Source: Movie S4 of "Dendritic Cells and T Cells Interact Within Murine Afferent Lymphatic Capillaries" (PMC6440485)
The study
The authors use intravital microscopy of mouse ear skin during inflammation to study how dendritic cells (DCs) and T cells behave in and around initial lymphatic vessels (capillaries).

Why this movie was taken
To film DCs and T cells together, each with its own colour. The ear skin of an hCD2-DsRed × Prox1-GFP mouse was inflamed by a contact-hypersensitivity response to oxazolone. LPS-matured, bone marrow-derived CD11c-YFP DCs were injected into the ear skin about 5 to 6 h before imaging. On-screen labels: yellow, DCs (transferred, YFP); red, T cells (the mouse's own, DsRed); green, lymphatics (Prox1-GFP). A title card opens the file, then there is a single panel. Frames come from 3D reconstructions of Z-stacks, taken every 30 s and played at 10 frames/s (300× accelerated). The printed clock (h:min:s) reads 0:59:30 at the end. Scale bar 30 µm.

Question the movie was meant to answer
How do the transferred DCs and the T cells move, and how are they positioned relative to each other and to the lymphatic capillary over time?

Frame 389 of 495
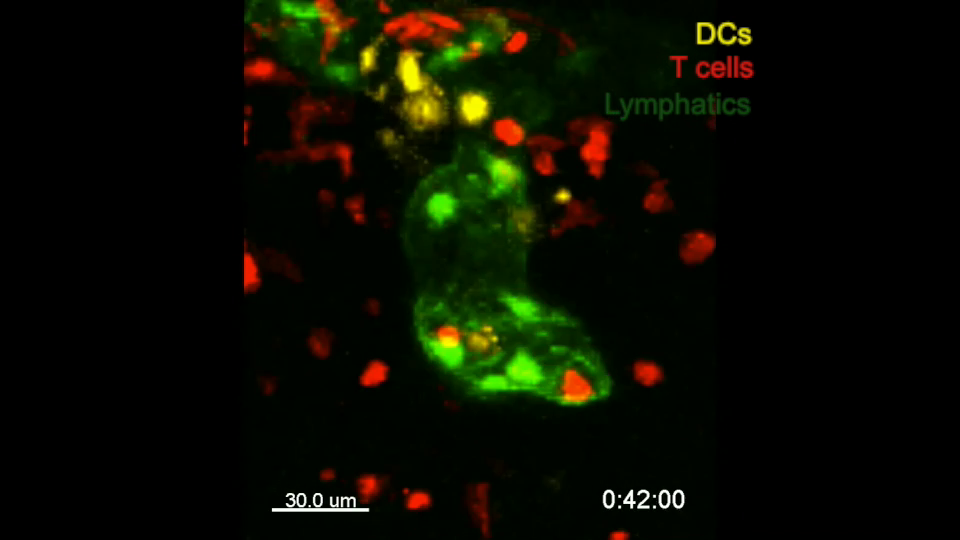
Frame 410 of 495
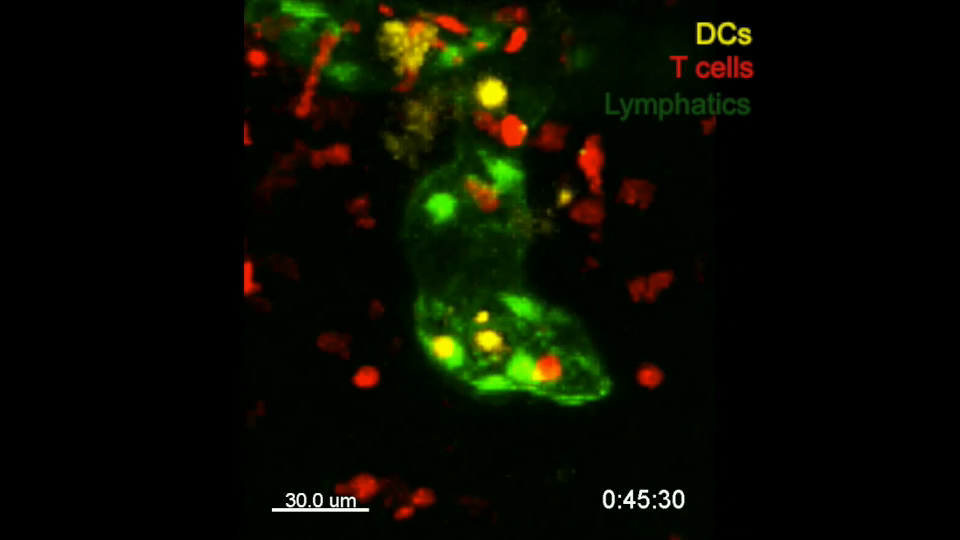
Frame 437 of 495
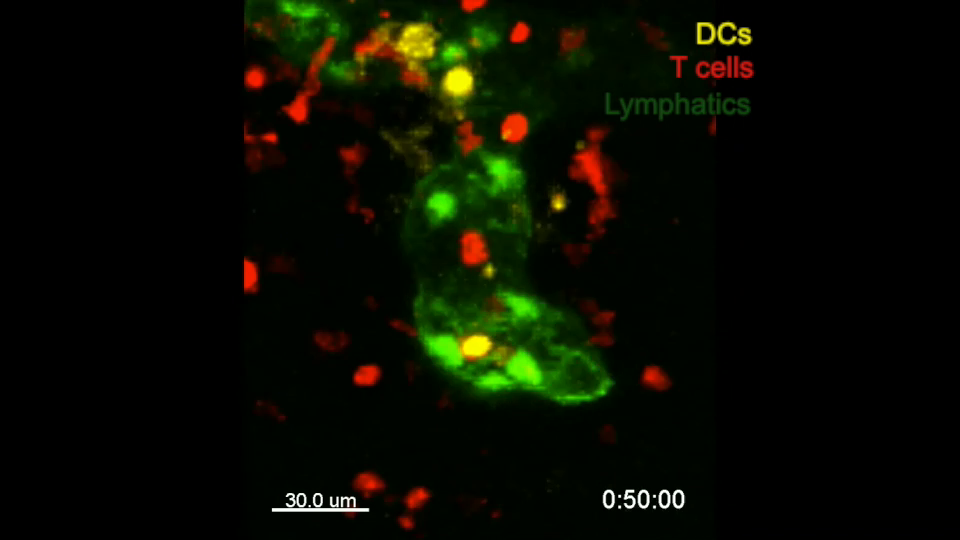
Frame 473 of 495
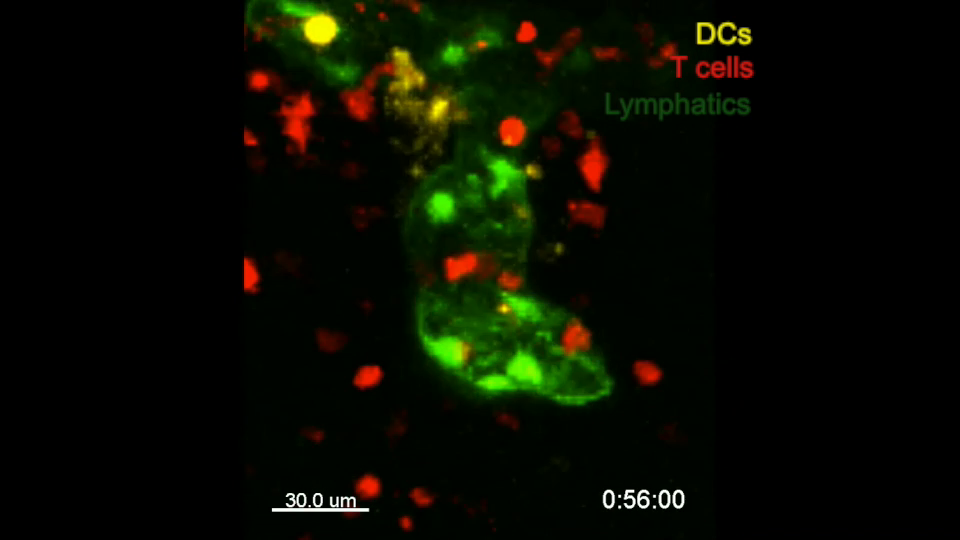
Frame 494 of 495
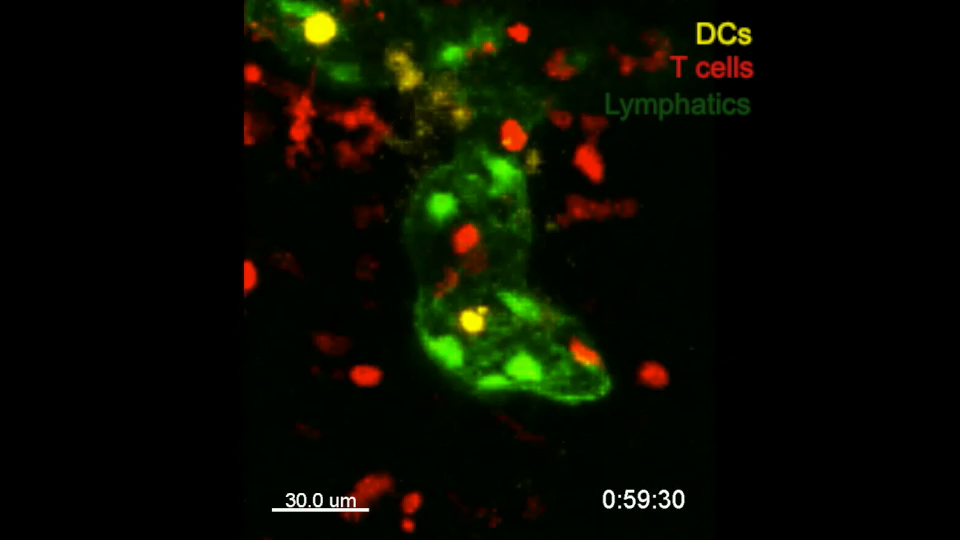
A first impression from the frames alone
A rounded DC moves along the neighbouring lymphatic in one sudden burst, then stops. Seen: a compact, bright DC stays within a small area near the neck for about half an hour (about 22:30-50:00). It then slides some 44 µm along the neighbouring lymphatic between 50:00 and 51:00 and holds its new place to 59:30. The round T cell and endothelial cell bodies beside it do not shift. Established: DCs crawl at a few µm/min, and passive transport is expected mainly in collecting vessels. Inference: a loosely held, rounded luminal DC was moved by a brief pulse of lymph. If so, flow in initial lymphatics may be intermittent, and a DC may first lose its spread, adherent shape. Fast T cells in the sac show no matching jump, so any pulse would have bypassed the blind sac.

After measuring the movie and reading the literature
Dendritic cell makes one jump, then stops
One round injected immune cell, wandering at ordinary crawling speed at the mouth of a blind lymphatic sac, moved about 44 micrometres in at most one minute and soon after became motionless; being carried by lymph is the likeliest cause, but this was not tested.

A round, bright, transferred DC sits where the neck of a blind lymphatic sac meets a larger vessel. The first reader saw it remain for half an hour, jump 44 µm and stop. The pixels confirm that: steps of 28.1 and 15.8 µm between 50:00 and 51:00, caught halfway with similar brightness. Image drift is negligible. This is one event in one cell.

Two details need correcting. The cell was not at rest before the jump: it wandered without direction at about 6 µm/min within a small area. And it did not stop at once: it shifted about 2 µm per 30 s until 53:30 and was then motionless.

The cause cannot be tested here. Luminal depth, lymph flow and cell health are not visible in a projection without a tracer. Passive carriage followed by adhesion remains the likeliest account, about one in two, because the jump is far above the cell's own earlier steps and above the largest 30 s step, 10.7 µm, among four DCs tracked through in Videos 1, 5 and 7, while remaining slower than quoted capillary flow.

Several measurements count against a stronger claim. The wandering before the jump is not evidence of detachment: its speed equals the authors' median for intralymphatic DCs (Fig. 2C), and DCs in Videos 1, 5 and 7 are just as directionless. It is larger than my estimate for free diffusion and less than linear in time. Elongation at the halfway point fits scan smear or active stretching. Sac T cells made no jump visible by eye, but their median step was modestly high at 50:30 and larger steps would have escaped the matching. So neither a pulse that bypassed the sac nor one that reached it is shown. A steady stream entered from a sheltered junction would serve as well. The proposed link between rounding and jumping is not supported, since compact DCs are seen inside other vessels without jumps.

No such displacement was found in the source passages, Figs 1-2 or the supplement text read; Movie S4 was labelled for another DC. The nearest paper opened, a 2021 review, describes passive leukocyte transport in collectors and says capillary flow does not support it. What remains is a single, unreplicated fast displacement of one DC in a capillary-like segment. Raw stacks, a luminal tracer with faster sampling, and a viability marker would decide it.

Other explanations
1. Active burst of crawling or amoeboid movement (about 28%). For: normal crawl speed and live-looking movement before and after; elongated along the path. Against: 56 and 32 µm/min in successive intervals; fastest 30 s step in the 4 control DCs equals 21 µm/min. The Fig. 2C values, up to about 13 µm/min, are whole-track means and not a like-for-like limit.

2. Cell outside the lymphatic lumen, moved by tissue fluid or in a blood vessel (about 14%). For: projection only; part of the path crosses the vessel's lower border. Against: start and end overlie green vessel; no large tissue shift.

3. Two DCs swapping visibility (about 5%). Against: intermediate position, similar brightness, one such cell at a time. For: brightness differs by up to a quarter at 51:30.

4. Drift or splice (about 1%). Against: regular cadence, near-zero registration.

5. Small remainder (about 2%): other. A dead or dying DC is compatible with passive carriage and sticking and cannot be excluded.

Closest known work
Nearest: PMC8161367 (opened; review). Same: crawling and arrest in skin capillaries, then detachment and passive transport, including a T cell rolling at about 16 µm/s in a contracting skin collector. Differs: it says capillary flow of 3-5 µm/s 'does not support passive transport'. What is left as new: one DC's brief fast displacement beside a blind sac, with a later stop, cause unknown.

PMC6440485 (source; opened by passages): same setting, arrest and patrol, no jump found.

PMC5347029 (opened by passages): neutrophils crawl at 4-6 µm/min on lymphatic endothelium, mostly with flow; no jump in those passages.

PMC11837973 (abstract only): DC exodus through lung lymphatics.

Russo 2016 and Teijeira 2017, cited by the source, were not opened and could contain similar events.

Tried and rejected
Dropped: the idea that the walk before the jump shows a cell floating at thermal rates, and that step cosine could tell floating from crawling cells. Three control DCs have the same near-zero cosine, one with nearly the same MSD, and the speed is the published crawling median.

Weak tests: sac T-cell matching was capped at 12.4 µm per step and showed a modest high at the jump. Trackers in checks lost cells or were gate-limited. The 60 µm search flagged the main jump but as 17.9 µm, because it switched to the neighbouring spread DC; it can detect an event but not measure it. Its 37 µm Video_7 flag falls on the clip's last time point, discarded. A 19.5 µm flag at about 16 min in the main movie, after that tracker had already left the spread DC, is probably a switch to a static orange-green body, but was not resolved.

Earlier history: a dim body is at the site from about 19 min and brightens at 22:00-22:30; a link to an earlier round DC could not be shown.

